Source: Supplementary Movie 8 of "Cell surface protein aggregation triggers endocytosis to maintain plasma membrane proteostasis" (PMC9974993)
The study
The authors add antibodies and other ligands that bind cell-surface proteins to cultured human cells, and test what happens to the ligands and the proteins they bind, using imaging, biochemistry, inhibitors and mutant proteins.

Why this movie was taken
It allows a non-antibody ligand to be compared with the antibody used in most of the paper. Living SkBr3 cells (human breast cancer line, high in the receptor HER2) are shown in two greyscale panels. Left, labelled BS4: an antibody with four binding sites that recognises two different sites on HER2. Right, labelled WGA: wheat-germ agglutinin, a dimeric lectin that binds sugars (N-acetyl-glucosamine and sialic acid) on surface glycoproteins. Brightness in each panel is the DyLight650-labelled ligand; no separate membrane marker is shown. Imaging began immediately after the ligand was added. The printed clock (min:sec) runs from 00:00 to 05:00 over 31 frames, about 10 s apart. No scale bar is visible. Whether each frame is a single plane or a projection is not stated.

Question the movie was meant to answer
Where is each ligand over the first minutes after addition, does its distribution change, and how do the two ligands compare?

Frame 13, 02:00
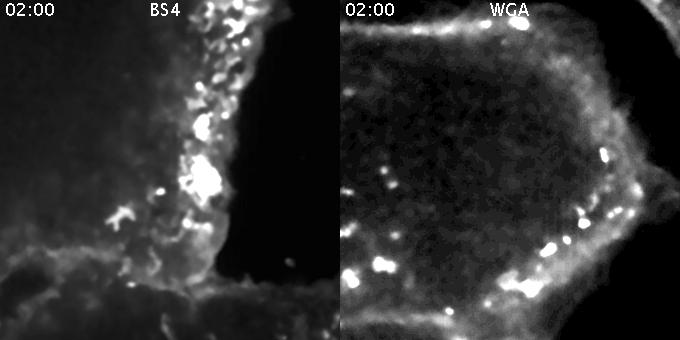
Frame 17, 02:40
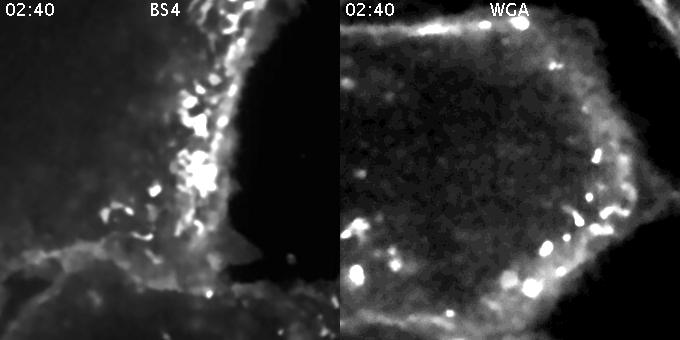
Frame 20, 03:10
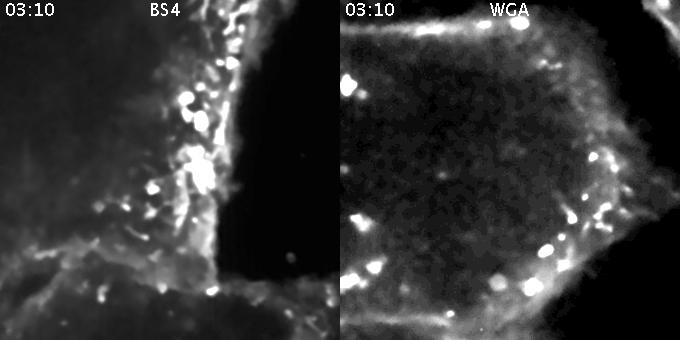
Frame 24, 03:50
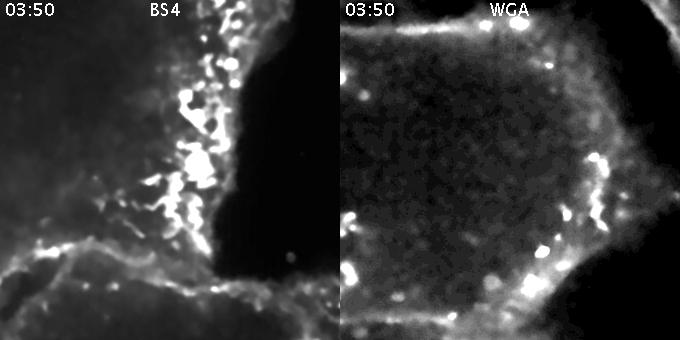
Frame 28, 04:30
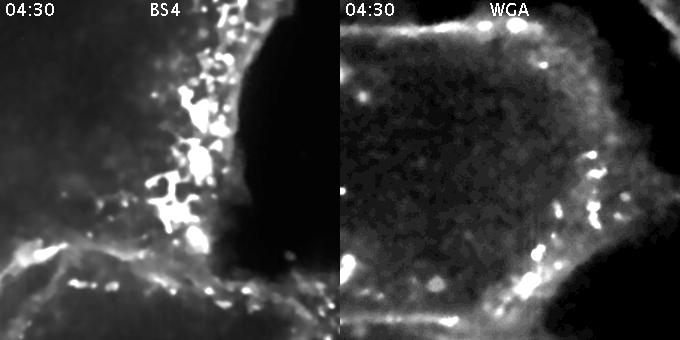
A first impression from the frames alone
The bright edge band spreads along the margin toward the neighbouring cell, and thick strands appear in its wake. Seen: label sharpens on the margin above the mass at 02:40, is a long band by 03:00, appears below the mass as a diffuse column at 03:10, and becomes a sharp line reaching the corner by 03:20. By 03:50 that lower stretch has broken into coarse strands behind a dim rim. The notes record the two stretches but not the order along the edge. Established: ruffles and actin waves can travel laterally along cell edges. Inference: a lateral folding wave may sweep BS4-bound HER2 inward and leave strands behind it, so strand position would be set by the edge dynamics and not only by ligand binding.

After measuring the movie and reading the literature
Collapsing cell edge packs bound antibody inward
In one cell, the lower part of a bright edge line appears when a thin flap falls back and packs bound antibody into a strip that moves inward and becomes a strand, while only the upper part shows signs of spreading along the edge.

What cannot be shown comes first. This is one cell, one upper band and one lower band, 10 s apart, with no actin or membrane marker, so the cause is untested. Two results go against my reading: the upper band does light up in downward order (3 of 4 measures at p<0.05, neighbouring rows not independent), and it has no clear retraction of its own.

The bright stretches and later strands are real. The reader missed a thin dim flap on the lower margin in frames 16-18. It takes the mean edge from 226 to 243 px and falls back 15 px in the single step from frame 18 to 19. The lower band appears in that step. In all four measures the lower rows light at a median of 18.55-18.65, with no downward order. The junction above the mass, which a travelling band must cross first, lights at 19.35-20.4 in three measures and 18.1 in the fourth. At the upper band's apparent speed of 12-22 px per frame it could not have reached the lower margin in time. The rows beside the mass are too saturated to test continuity. An injected band of 30 px per frame was recovered well; at 60-120 its order was visible but its speed was not measurable. A single wave that speeds up is therefore unlikely, about 15%, not excluded. Over the whole margin order is positive, significant in 2 of 4 measures, as expected if the upper event simply came first, but also as a wave would give.

The lower band does not leave strands behind it; it becomes one. Its peak moves from 216 to about 203 px in five frames and stays. Summed signal is flat at 609-630 while the peak rises 129 to 226, which suggests packing of bound label, within the limits of clipping. Rim brightening followed 4 of 4 lower retractions, but an above-usual gain in strand content followed only 2 of 3, and strands existed earlier. I make the strand claim for one event.

Movie 3, one cell with a membrane marker, shows a bulge collapsing with a BS4-rich rim that moves inward, then a protrusion poor in BS4. The paper says this itself: motile lamellipodia and wave-like movements concentrate antibody towards the cell body (Fig. 2d). Supplementary Fig. 6a projects this movie without discussing order; Fig. 3 shows that aggregation alone occurs within minutes.

Conclusion: two separate events, about 75% likely; inward sweeping by collapse is seen for the lower one and already described by the authors. What remains new is small: one rim followed into one strand, and a hint of local spread in one upper band.

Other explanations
1. One lateral wave from upper margin to corner that leaves strands (the finding's reading): about 15%. For: upper band spreads downward (3 of 4 measures), whole-margin rho positive (2 of 4 significant), corner last. Against: lower rows simultaneous, junction later in 3 of 4 measures, no continuity shown past the mass, lag correlation p=0.33. A change to much higher speed below the mass is not excluded.
2. Local lateral spread confined to the upper margin, plus a separate lower collapse: this is compatible with the best explanation and about as likely as not (50%), since the evidence is one band with correlated rows.
3. New binding or clustering alone, unrelated to the edge: about 5%. For: the panel brightens from mean 30 to 65 and Fig. 3 of the paper shows aggregation within 2.5 min. Against: flat sum and inward path during this event.
4. Focus or projection of an upright fold as sole cause: about 5%; it may contribute to rim sharpness. Methods give 3.6 um z-stacks and maximum projections. Against: the signal stays as a strand when the edge re-extends.

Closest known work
Nearest: PMC9974993 (source, opened): same inward concentration of bound BS4 by a collapsing lamellipodium in SkBr3 cells. Left as new: following one rim into one strand, and a hint of downward spread in one upper band.
PMC10011572 (opened): biparatopic zanidatamab makes polarized HER2 caps in SK-BR-3 at 5 and 15 min; no edge dynamics in the passages read.
PMC7551206 (opened): biparatopic anti-HER2 rapid internalization in BT-474; no edge dynamics in the passages read.
PMC5730206 (abstract only): IQGAP1, an intracellular protein, at retracting edges of B16F10 cells.
PMC7380942 (abstract only): propagating Rho/Rac waves in migrating cells; no surface ligand.

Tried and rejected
My first statement that the margin shows no lateral order: withdrawn for the upper stretch after a check. Outer 12 px maximum: misses the set-back upper band. First onset method gave failed fits at some rows and disagreement between measures (lower rows by maximum 18.1-21.0, and 22.5 at a failed row); repeated with four measures and injected bands. Movie 3 radial unwrapping failed, replaced by line kymographs. WGA lower margin gives -0.45 (p=0.012); WGA upper gives +0.79 but its edge jumps about 90 px, so it is discarded as a segmentation failure.
Tests the claim needs but that cannot be run here: contour kymograph with actin and membrane markers in many cells; surface-label quench; frames of 1-2 s.

